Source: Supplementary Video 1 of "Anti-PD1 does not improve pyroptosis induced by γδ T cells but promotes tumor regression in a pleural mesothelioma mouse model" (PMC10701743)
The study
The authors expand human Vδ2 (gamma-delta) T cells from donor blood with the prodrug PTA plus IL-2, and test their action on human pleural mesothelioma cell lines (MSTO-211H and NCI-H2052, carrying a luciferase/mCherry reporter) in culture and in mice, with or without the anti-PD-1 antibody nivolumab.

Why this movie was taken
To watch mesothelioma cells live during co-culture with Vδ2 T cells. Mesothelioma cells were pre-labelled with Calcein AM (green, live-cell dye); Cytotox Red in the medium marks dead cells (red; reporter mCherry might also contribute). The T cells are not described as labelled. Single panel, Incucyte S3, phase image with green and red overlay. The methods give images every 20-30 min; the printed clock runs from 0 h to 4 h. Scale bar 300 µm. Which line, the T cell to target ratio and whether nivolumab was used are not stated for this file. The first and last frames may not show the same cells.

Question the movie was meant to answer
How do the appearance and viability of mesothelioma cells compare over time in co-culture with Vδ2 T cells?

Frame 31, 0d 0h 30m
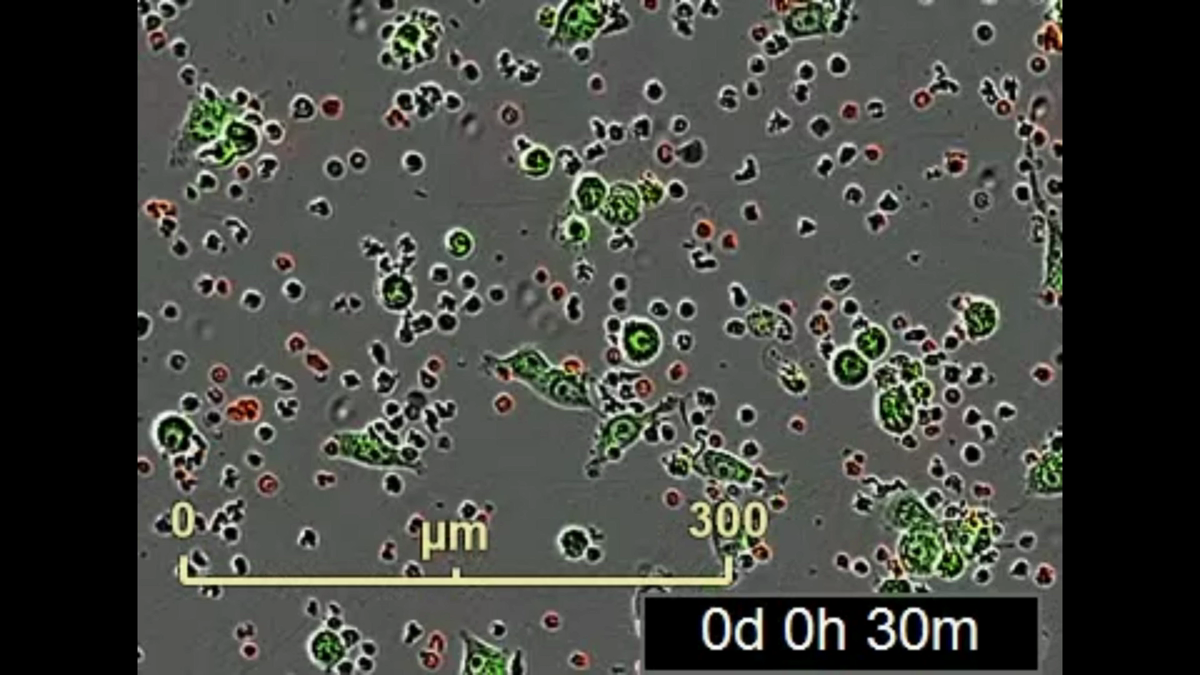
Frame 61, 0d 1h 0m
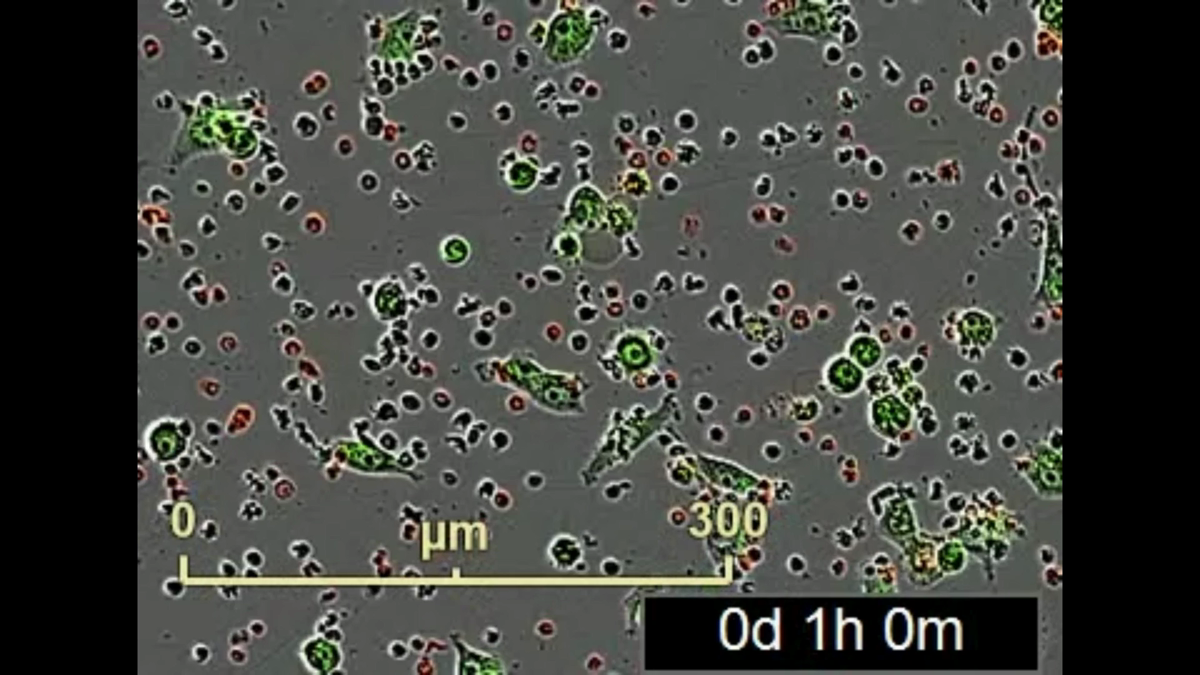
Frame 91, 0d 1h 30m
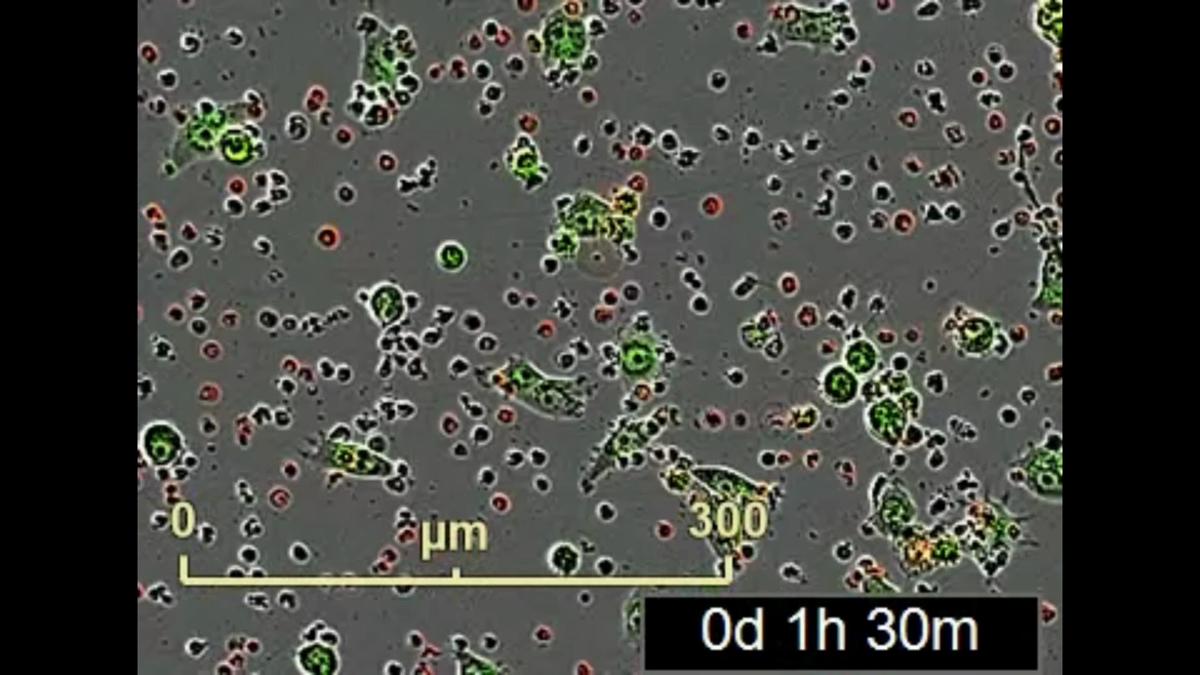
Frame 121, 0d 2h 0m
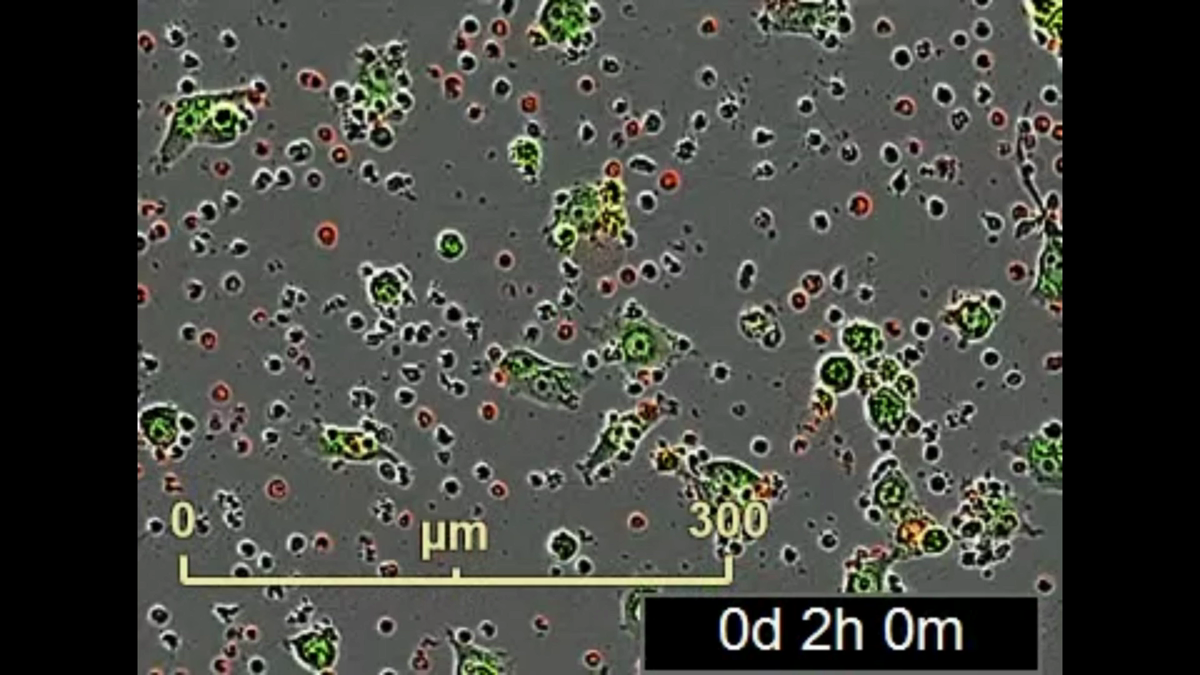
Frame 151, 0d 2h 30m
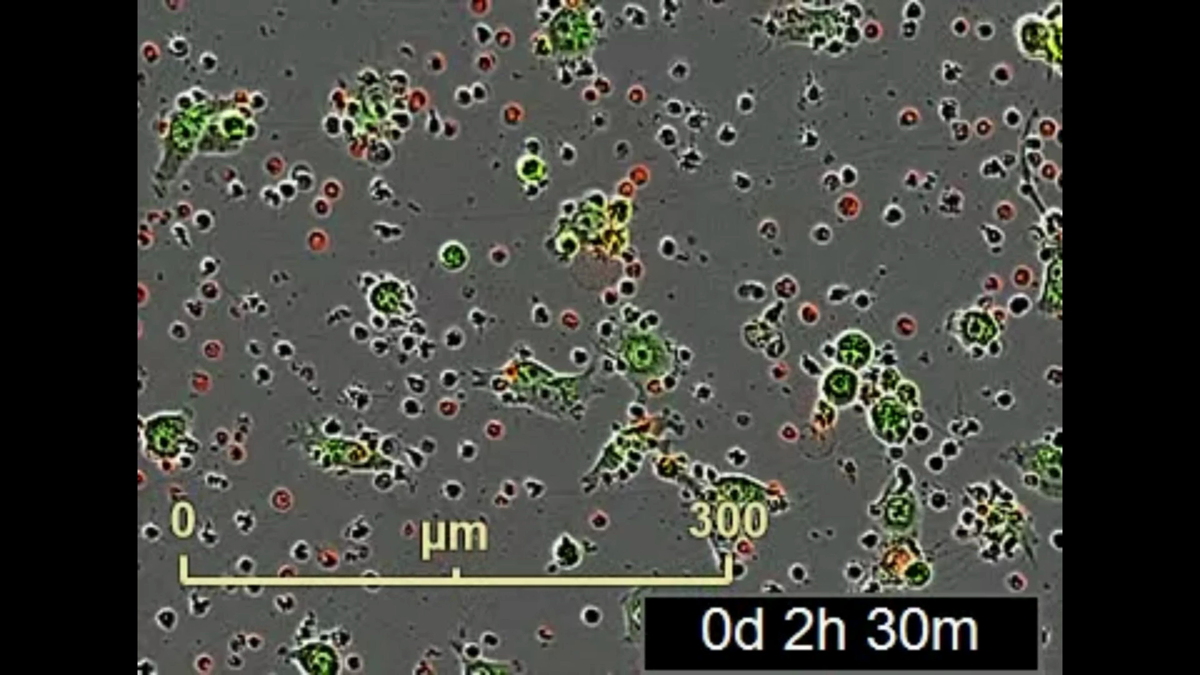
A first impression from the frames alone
T-cell load is very uneven: rough or formerly spread targets are heaped, smooth spheres stay nearly bare. Seen: by 3-4 h T cells pile on the upper-left, upper-cluster and bristling targets, at least two of which were spread earlier, while smooth Calcein-positive spheres in the same T-cell suspension carry few or none on their free surfaces. Inference: T-cell recruitment may feed on itself at engaged or damaged targets, through chemokine release or adhesion, or spread cells may display more ICAM-1, butyrophilin or retraction fibres that catch T cells, or smooth spheres may be higher off the substrate and harder for crawling T cells to climb. Known: swarming by homotypic chemokine signalling is described for CD8 T cells; whether Vδ2 T cells do this here is not shown.

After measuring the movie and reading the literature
T cells heap unevenly; early shape predicts little
In one small field filmed for four hours, T cells left the open dish and gathered on tumour cells, with 12 of 14 followed targets carrying at least three by the end; six of seven cells that were round at 30 minutes were among them, so being round early did not keep a cell bare.

The tests that would settle cause, following single T cells and blocking receptors or chemokines, cannot be run: the movie is nine images 30 min apart, in one field. What follows is counts on 14 objects.

The first reader saw T cells heaped on rough, formerly spread mesothelioma cells while smooth spheres stayed nearly bare. The heaping is real. Enrichment within 4 µm of targets rises from about 4-fold to 14-fold while open-field density more than halves, at all nine counting settings, with a pasted-cell control of 4 of 4. By 4 h, 12 of 14 objects carry at least three T cells; the range is 0 to 11.

The shape claim splits. Late in the movie, less round targets do carry more (rho -0.59, p 0.03; among nine single cells also per perimeter, -0.70, p 0.04), which favours the reader. Across all 14, perimeter scaling removes it (-0.15), and heaped T cells themselves roughen an outline. Early shape, which a capture explanation needs, does not predict late load (rho -0.25, p 0.40; per perimeter 0.24, p 0.41). Of seven single cells round at 30 min, six carried three or more T cells at 4 h and one none. The upper-left cell was ringed while round and spread afterwards. The one bare sphere would be expected to carry about three; zero has a chance of 3-4%, unremarkable for the emptiest of 14. The smooth pair is sparse, but partly covered by neighbours.

Self-feeding recruitment predicts that loaded targets gain faster. They did not, within intervals (-0.01) or lagged (0.12, p 0.28). Beyond 12 µm no excess was resolved, though 8-12 µm was raised at 3.5 h and a weak halo cannot be excluded.

Load is persistent from image to image (0.82), yet 26 of 98 intervals show net loss. Persistence fits T cells that stay where they land, my preferred but untracked reading, and equally fits lasting differences between targets. Dispersion beyond perimeter is mild, significant at four of eight times.

The nearest paper opened reports γδ T-cell clustering with mesothelioma cells under TCR-dependent killing. Several CTLs per target, CTL swarming and γδ T cells that do not detach are known; round tumour cells were easier to kill elsewhere. Only per-target counts in one field are added. The source paper uses the video for ballooning; Figures 1-5 and Suppl. Fig. 6, viewed, and all supplement legends show no load count.

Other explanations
1. Lasting target differences (butyrophilin, NKG2D ligands, adhesion molecules): about 30%. For: persistent load, mild overdispersion, one bare cell of 14; the paper finds BTN2A1 on ~6.2%/~4.6% of cultured cells. Against: 12 of 14 targets had at least 3 T cells, not a 5% minority. Test needed: marker staining or blocking; cannot be run.

2. Self-feeding recruitment: about 8%. For: known in CTLs; 8-12 µm zone raised at 3.5 h (2.35, 95% interval 1.08-4.12); load and nearby density weakly linked (0.21, p 0.056). Against: no load effect on gain; 12-20 µm zone not above background at any of 8 times (4 h: 1.44, 0.69-2.58, so a weak excess is not excluded); nearby density does not predict gain (0.05, p 0.59). Second-layer T cells in a heap could give the 8-12 µm rise. Test needed: paths of single T cells, chemokine block; cannot be run.

3. Shape or height controls capture: about 8%. For: late shape-load association; the bare sphere and sparse pair. Against: early shape does not predict late load, 6 of 7 early-round cells acquired at least 3 T cells, and one was ringed before it spread. Test needed: side view and controlled spreading; cannot be run.

4. Counting artefact as the main cause: about 4%. Blebs mimic T cells; red-ringed and stacked T cells are missed; halo inflates small-sphere perimeter. Control 4 of 4 and stable to settings, but that control was on a clean sphere, not a heap.

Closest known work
Nearest: PMC10063812 (opened, passages). PTA-expanded γδ T cells cluster with mesothelioma lines at antigen doses that trigger TCR-dependent killing, apparently not in CD16-dependent killing. Same effector, tumour type and clustering; it reports microscopic clustering in the passages read, not load per target over time. What is left as new here: only a per-target count over 4 h in one field.

PMC8410835 (opened, passages): >90% of successful B16F10 kills preceded by 2-9 CTL encounters. Same: several killers per target. Different: αβ CTLs, damage addition.

PMC7669268 (opened, passages): CTL swarming via CCL3/CCL4, also activated human T cells. Proposed mechanism; load-dependent gain is not detected here.

PMC9647090 (opened, passages): round tumour cells killed MORE than flat ones by NK and T cells; ICAM-1 not significantly changed. Measures killing in microwells, not load; speaks against the ICAM-1 version.

PMC10533871 (opened, passages): after HMBPP, more than half of γδ T cells never detached in 16 h. Makes retention plausible; targets here are not stated to be HMBPP-treated.

PMC6143661 (abstract only): LFA-1/ICAM-1 T-cell aggregates in tumours.

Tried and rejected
Held frames: only 9 images. Drift: 55 px between the first two images, then under 14 px, corrected; cells followed. Early shape predicts late load: no (n=14). Early or prior load predicts gain: no. Pull beyond 12 µm: none resolved, weak excess not excluded. Detector and rim settings varied; pasted-cell control passed. Not rejected: late shape-load association. Could not be run: single T-cell paths, arrivals and departures, receptor or chemokine tests, repeat field, T-cell-free control.

